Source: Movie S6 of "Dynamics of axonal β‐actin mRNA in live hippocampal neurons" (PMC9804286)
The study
The authors film single β-actin mRNA particles in cultured hippocampal neurons from MCP × MBS mice, and ask how these mRNAs move in axons and their subcompartments, and whether their movement is related to the actin network.

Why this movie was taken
It is an example of two-colour live imaging of mRNA and F-actin; no drug treatment is mentioned. Green is MCP-GFP, which binds MBS stem loops in endogenous β-actin mRNA (up to 48 GFPs per mRNA), so one mRNA appears as a small spot. Red is mCherry-UtrCH, which binds F-actin; it was transfected sparsely so that an individual axon could be recognised by shape. Distinctly bright red regions along axons are called actin patches. Single merged view, HILO microscopy. The printed clock, read as min:s, runs 00:00 to 23:06. The caption says one frame every 3 s, but clock and frame count suggest about 5 s, so the match to this caption is not fully certain. No scale bar is visible.

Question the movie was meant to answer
How does β-actin mRNA in a live axon behave over time in relation to F-actin?

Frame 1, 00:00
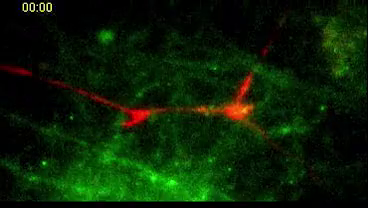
A single axon from a sparsely transfected hippocampal neuron crosses a mesh of neighbouring cells, its F-actin reported by mCherry-UtrCH. The axon is thin along its shaft but holds dense F-actin in two places: a wedge-shaped patch with a short side projection, and a larger patch at a junction where one strong and one fainter process diverge. Such patches could be nascent branches, filopodial bases or presynaptic sites; this frame cannot say which.

Axons lie far from the nucleus, and other work shows that β-actin mRNA is carried there, largely by motors on microtubules, and translated locally to supply actin for growth and branching. An mRNA may therefore alternate between runs, confined diffusion and docking. The movie asks whether F-actin-rich regions affect that behaviour, for instance by trapping mRNA.

At this moment, MCP-GFP marks probable mRNA particles in the shaft just short of the junction and within the junction patch itself, while the wedge-shaped patch shows almost none. F-actin enrichment alone thus does not guarantee detectable mRNA. Every neuron here carries MCP-GFP, so spots off the axon belong to unlabelled neighbours, and some overlap may be theirs too. Whether the axonal particles are anchored or passing through needs time to reveal.

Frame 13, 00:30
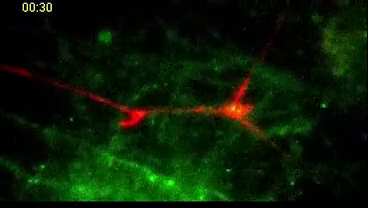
Β-actin mRNA in the junction patch is neither rigidly anchored nor passing straight through: it wanders inside the F-actin-rich region. A bright MCP-GFP particle appears near one side of the patch, then the other, then at the edge where the shaft enters, then back across, shifting by much of the patch width within seconds. By 00:30 signal lies near the base of the strong process, possibly as two particles, so I cannot be sure one mRNA accounts for every position.

Back-and-forth movement without visible exit suggests confined diffusion, perhaps with brief motor-driven steps. The actin mesh may hinder escape, but a simply wider compartment could also retain the mRNA.

In the shaft just short of the junction, the particle signal weakens; those mRNAs may have moved, left focus or bleached. The wedge-shaped patch still holds almost no mRNA, yet its F-actin reshapes modestly into a hook, so this small remodelling proceeds without detectable mRNA there.

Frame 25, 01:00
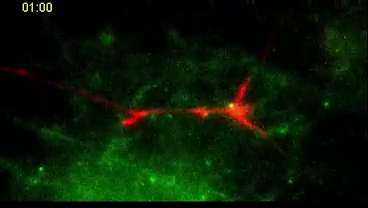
The β-actin mRNA remains confined to the junction patch, which strengthens the case for retention with local mobility. The bright MCP-GFP particle shifts from the patch interior to the base of the strong process, back inside, to the shaft-facing side, inward again, and by 01:00 once more to the base of that process. It revisits places within seconds without visibly entering either branch. Confined diffusion with brief pauses fits this best, though a second particle could account for some positions.

In the shaft just short of the junction, F-actin gathers into a compact patch: a thin streak at 00:30 is a distinct wedge by 00:39 and persists. Local actin assembly or filament clustering could produce this within seconds. Weak mRNA signal lies at its junction-facing edge, so the two are neighbours, but new translation is unlikely to drive so fast a change.

Dimming of the neighbours and distal axon at 01:00 probably reflects a focus shift rather than mRNA or F-actin loss.

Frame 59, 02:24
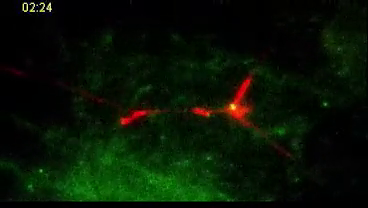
The junction patch still holds its β-actin mRNA, probably more than one copy, and the signal now explores almost the whole compartment. An MCP-GFP particle lies inside the patch at 01:09, and at 01:12 two separate spots appear, one inside and one toward the outer edge, each about as bright as the usual single spot. That points to two mRNAs, although only one is seen three seconds before and after. A particle is at the shaft entrance at 01:15, a pair is again separable at 01:24, and single spots follow at the far edge between the branches (01:39 to 01:48), at the base of the strong process by 01:57 and there again at 02:24. Turning back at the edges, without visible exit, supports confinement, and the repeated returns hint at transient docking at the base.

By contrast, the weak signal at the junction-facing end of the small shaft patch barely moves, so that mRNA may be tethered there.

F-actin remodels meanwhile: the shaft patch bulges, then elongates, and the wedge straightens into a slanted rod. F-actin signal falls in the shaft between these patches and near the base of the fainter process, through redistribution, bleaching or focus change.

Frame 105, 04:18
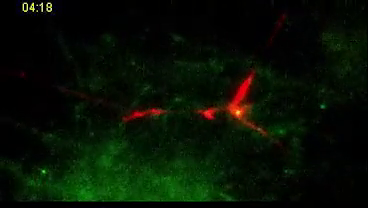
The β-actin mRNA remains in the junction patch but shifts its range: the MCP-GFP particle leaves the base of the strong process and now explores the outer half of the patch, between the two branches. It sits beyond the densest F-actin at the far edge from 02:33 to 02:42, returns inside at 02:45, and then moves between the interior and that outer side, touching the edge again at 03:42 and 04:12 before lying inside at 04:18. Docking at the strong base was therefore at most temporary; confined diffusion still fits, without visible entry into either branch. The dense F-actin core does not itself set the boundary, because the particle steps outside it and comes back.

The weak mRNA signal at the small shaft patch persists to 03:00 but is not distinct afterwards, so my suggested tether may have released, or the GFP bleached or left focus. That patch's F-actin thins by 03:00, then thickens into a wedge, without a clear mRNA there. The rod-like patch likewise extends along the shaft toward the junction, probably through actin turnover.

From 03:00, F-actin also appears farther out, in line with the strong process, peaking briefly near 03:54: probably its distal continuation, through assembly or a focus change.

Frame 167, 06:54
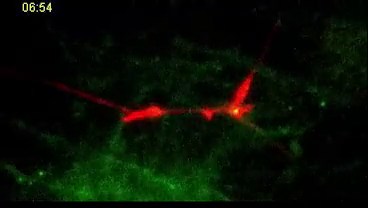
The junction patch has now held its β-actin mRNA for nearly seven minutes, but the particle visits its margins and steps beyond the dense F-actin. The MCP-GFP particle is at the base of the strong process from about 04:36, inside the patch from 04:45 and at the outer edge at 05:24. It then reaches the root of the fainter process and stays there from 05:54 to 06:03. By 06:06 it has crossed to a short projection between the branches, where F-actin is weak, and it remains there until 06:12; it is back at the strong base by 06:30 and inside at 06:54. Pauses of several seconds at such sites, each followed by return, suggest brief docking within a confined range rather than departure along a branch.

F-actin is redistributed among compartments. The rod-like patch thickens and swells at its junction-facing end, and signal in the shaft beyond it rises, while the fainter process dims after 04:45. Local assembly, filament flow or small focus shifts could contribute. No distinct mRNA accompanies the rod's growth, so existing actin monomers probably suffice.

The small shaft patch broadens at 05:36, then contracts. A thin F-actin thread now links the strong process to its outer segment, supporting the earlier guess of one continuous process.

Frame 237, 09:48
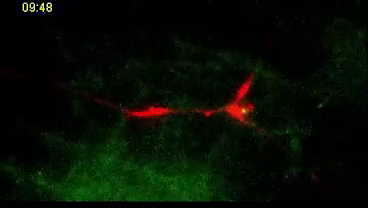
Β-actin mRNA slips out of the dense F-actin into the root of the fainter process and then comes back, so the junction patch is not a sealed cage. The MCP-GFP particle first reaches the neck where the shaft enters (07:24), then holds almost still in the corner between shaft and strong process from 08:12 to 08:33, as if briefly docked. From 08:57 to 09:15 it is mostly just beyond the patch, at the start of the fainter process, with a short return at 09:03. It is indistinct at 09:18, then lies at the outer edge between the branches from 09:30 to 09:45. If this is one mRNA, it probes each exit within minutes without travelling on, which fits confined diffusion or recapture better than physical enclosure by actin.

F-actin also appears far along the line of the fainter process: a faint patch emerges by about 07:45 and persists, well separated from the junction. Focus is steady then, so some local assembly is likely.

The small shaft patch broadens until 07:51, shrinks to a remnant by 09:12 and only partly recovers, consistent with net actin disassembly or filament dispersal. The rod-like patch flattens into line with the shaft and loses signal at its far end, and the strong process narrows, both without distinct mRNA.

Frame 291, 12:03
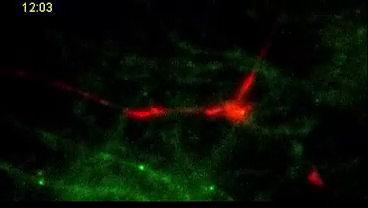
The axon builds a large F-actin patch far out along the line of the fainter process. mCherry-UtrCH there roughly triples between 11:00 and 12:00 and spreads over a wider area while neighbouring cells stay equally sharp, so local assembly or filament delivery is more likely than refocusing. No distinct mRNA is seen in it. The stretch of the fainter process nearer the junction almost vanishes meanwhile.

β-actin mRNA stays in the junction patch. The MCP-GFP particle moves from the far side to near the strong process's base (10:12), then the interior (10:33 and 10:57). Its signal weakens and flickers from 11:18: it is distinct at 11:39, lost for about ten seconds, then distinct again at 11:54 and 12:00. A neighbouring field refocuses at about 10:15, but diffuse MCP-GFP has declined steadily to about half since the start, so bleaching contributes to the weaker signal.

A neighbouring cell offers a contrast: one bright mRNA particle holds still from 10:33 to 11:18, shifts along its process by 11:42, then stops again. That directed step suggests motor transport between docked pauses.

The small shaft patch regrows from its remnant, dips near 11:45 and recovers by 12:03, so this site disassembles and rebuilds within a minute or so, again without distinct mRNA.

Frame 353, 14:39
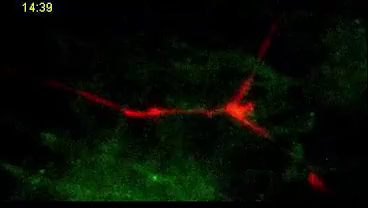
Β-actin mRNA visits the edge of the junction again and returns. A distinct MCP-GFP particle is inside the patch at 12:30, sits at the tip of the short projection between the branches from 12:48 to 12:57, and is inside again at 13:09 to 13:15. Leaving the core therefore did not lead to exit. From 13:21 mostly diffuse signal remains, with a brief spot inside at 14:24; gradual bleaching and defocus are as plausible as departure.

F-actin redistributes around the junction. The small shaft patch shrinks by 13:48 and is nearly gone by 14:15, while the fainter process strengthens into a clear branch by 14:39. That rise begins before the focus shift near 14:36, so part of it is probably real; simultaneous disassembly and assembly, or filament flow, could explain it. Farther out on the same line, the distal F-actin patch keeps growing until about 14:00, then dims when the focus shifts. The short projection is distinct at 14:39 where the mRNA sat at 12:57, but that alone does not show local translation.

The neighbour's mRNA steps along its process by 12:30, then stays nearly fixed for two minutes, supporting transport followed by docking.

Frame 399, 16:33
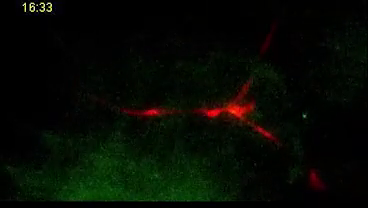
The junction patch still holds β-actin mRNA, so the loss of signal after 13:21 probably did not mark a departure, although a newly arrived particle is possible. An MCP-GFP particle is inside the patch at 15:00, at its outer edge between the branches at 15:18, indistinct at 15:36, then bright on the shaft-facing side at 15:57. By 16:15 it lies in the corner between shaft and strong process, and by 16:33 it is indistinct again. If this is one mRNA, it crossed the patch in under a minute without visibly entering a branch, which again favours confined diffusion over stable anchoring.

The small shaft patch rebuilds from near nothing into a dense cluster, even as much of the axon and its neighbours dim, so local F-actin gain is probably real. The mRNA approaches only after regrowth is under way, which argues against new translation triggering it. Meanwhile the rod-like patch contracts toward its junction-facing end, and F-actin in the fainter process reaches farther out. One particle off the axon, probably a neighbour's, stays nearly fixed from 15:36, as expected if docked.

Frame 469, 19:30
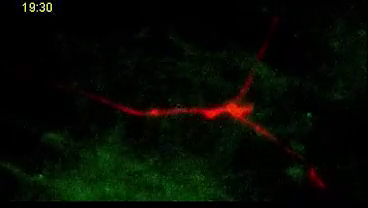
The β-actin mRNA again crosses the junction patch without visibly leaving it, so retention with local mobility still holds late in the movie. The MCP-GFP particle is bright in the shaft-facing corner, at the base of one branch, at 17:06. It is slightly deeper at 17:33, back in the corner by 17:48, across the patch near the other branch's base at 18:03, and in the interior at 18:33. From 19:00 to 19:15 a weak spot sits at the tip of the short projection between the branches, and by 19:30 only diffuse signal remains. Earlier signal losses reversed, so defocus or bleaching is as plausible as departure.

The small shaft patch keeps its dense F-actin for the whole interval, first as a pointed wedge and then nearly fused with the junction patch. No distinct mRNA sits in it, so its maintenance probably draws on existing actin. The rod-like patch evens out into the shaft, leaving a small node. The originally fainter branch has a thick F-actin segment near 17:06, and by 19:30 a thin thread links it to the distal patch, suggesting that both belong to one process. Neighbours sharpen too, so refocusing probably helps to reveal this link.

The neighbour's particle barely moves for three minutes, as expected of a docked mRNA.

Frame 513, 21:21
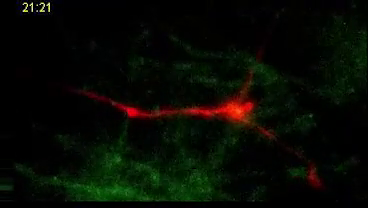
The axon builds a new F-actin patch in the shaft, at the bend beyond the small node left by the rod-like patch. mCherry-UtrCH brightens there by 20:24 and forms a sharp wedge by 20:42 that persists at 21:21. The field refocuses near 20:12, which may exaggerate the start, but the node fades while the bend brightens, so focus alone does not explain it. The node is still visible at 20:24, so the patch did not simply slide from it; local assembly or filament gathering is more likely. No distinct mRNA appears there, so the patch probably forms from existing actin. A neighbour's thin process reaches it, but contact as a cause is only a guess.

The junction patch probably still holds β-actin mRNA: a weak MCP-GFP spot is at its outer edge at 19:48 and stronger signal is inside at 20:24 and 20:42, then diffuse. The small shaft patch flattens along the shaft toward the junction, while the outer part of the strong process dims, perhaps partly from focus.

The neighbour's docked particle weakens but stays within about its own width and is still visible at 21:06, so it remains docked for this interval too.

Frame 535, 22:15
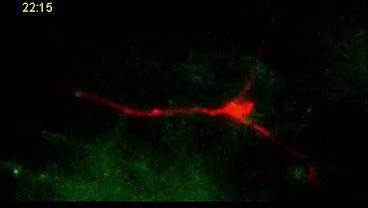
The axon dismantles the F-actin patch it had just built at the shaft bend, so this structure lasted only about a minute and a half. The mCherry-UtrCH wedge is still strong at 21:30, a thin remnant by 21:48 and almost gone by 22:06. The focus shifts near 21:36, but the decline continues afterwards while the junction patch stays bright, so net disassembly or filament dispersal is likely. F-actin meanwhile gathers again where the small node had been: a patch appears there by 22:06 and is compact at 22:15. It brightens in place rather than visibly sliding from the bend, which suggests that this shaft site favours assembly. Neither patch holds distinct mRNA.

A probable β-actin mRNA is now seen beyond the bend, where F-actin signal is weak. A faint MCP-GFP spot lies just beside the axon at 21:24; by 21:36 the spot is brighter and meets the axon's edge, and it then shifts across the thin shaft by about 22:00 and holds its place along it. It may be docked without dense F-actin, but its start beside the axon makes a neighbour's particle, brought into focus, a strong alternative. No distinct mRNA is resolved in the junction patch; earlier such losses reversed, so departure cannot be concluded.

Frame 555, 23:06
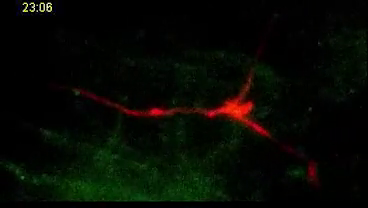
The junction patch probably still contains β-actin mRNA in the final minute, so the missing signal at 22:15 did not mean departure. At 22:39 a clear MCP-GFP spot lies on the shaft-facing side, with a much weaker one near the base of the currently brighter branch. At 22:57 one bright spot lies in the interior, then only diffuse signal remains. The weak second spot is near the limit of detection after long bleaching, so on its own it is poor evidence for two mRNAs. Retention with local mobility still fits, but the movie cannot separate actin hindrance from docking or a wider compartment.

F-actin strengthens markedly in the originally fainter branch, about doubling from 22:06 to 23:06, and its distal patch recovers too. Focus improves a little, so part of the gain may be optical. The newest shaft patch broadens, and F-actin gathers again beside the junction by 22:57, all without persistent distinct mRNA.

The probable mRNA beyond the bend barely moves through 23:06, consistent with docking where F-actin is weak, if it belongs to this axon. F-actin therefore remodels locally here without requiring a resident, detectable mRNA, and dense F-actin does not by itself predict where mRNA is found.

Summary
An axon obtains β-actin mRNA by transport. In retinal axons its movement along the shaft needs microtubules but not F-actin (PMC6139529). Here the F-actin-rich branch junction holds a bright MCP-GFP particle in nearly every frame for eleven minutes and intermittent signal until 22:57. The particle crosses the patch within seconds, pauses at the strong process's base (02:24, 08:12–08:33), and several times steps out of the dense F-actin. It reaches the root of the fainter process (05:54–06:03, 08:57–09:15) and a short projection between the branches (06:06–06:12, 12:48–12:57), but each time signal returns inside. Two equally bright spots at 01:12 suggest more than one mRNA. Later fading fits progressive bleaching, with focus shifts, at least as well as departure.

F-actin is more changeable. The wedge becomes a rod by 02:24 and a small node by 19:30. A patch beside the junction forms at 00:39, is low near 03:00, 09:12 and 14:30, and rebuilds each time. A distal patch on the line of the fainter process appears by about 07:45 and grows strongly from 11:00 to 14:00. A patch at the shaft bend lasts from about 20:24 to 22:06, and the node site then refills. Most of this proceeds without distinct mRNA, so existing actin probably suffices.

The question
This movie answers the question partly. β-actin mRNA stays mobile within an F-actin-rich junction: over the first nine minutes its displacement stops growing after about a minute, as expected of confined motion with brief docking. The particle can leave the dense F-actin and return, so a sealed actin cage is unlikely. F-actin also does not predict mRNA: the wedge or rod, the distal patch and the bend patch hold little or none. In a companion movie of this study, some mRNAs pass an actin patch and one anchors, so association is not obligatory. One axon without actin perturbation cannot show that F-actin causes retention; a wider compartment or other anchors could do so. Lost signals and possible multiple particles also prevent a continuous trajectory or a reliable residence time.

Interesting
First, the shaft repeatedly builds F-actin at the same places, beside the junction (00:39, 12:03, 16:33) and at the node (22:15). These could be recurring nucleation sites, perhaps linked to a synapse or organelle. I am fairly confident of the recurrence, not the cause. A volume marker, presynaptic and endosome labels, then inhibition of formins or Arp2/3, would test this.

Second, F-actin prominence shifts from one branch to the other, while the distal patch grows on the line of the gaining branch. That growth from 11:00 occurs at steady focus, so I am fairly confident that it is real; competition between branches for actin is a guess. Three-dimensional imaging and photoactivatable actin could test it.

Third, the mRNA signal returns several times to the projection and the branch root. In retinal axons in vivo, RNA granules dock at the base of emerging protrusions (PMC5563073), so these may be docking sites. Confidence is moderate for the visits and low for their function. A translation reporter and faster three-dimensional tracking would test it. The nearly still spot beyond the bend (from 21:36) could be another docked mRNA, but it began beside the axon and may be a neighbour's.

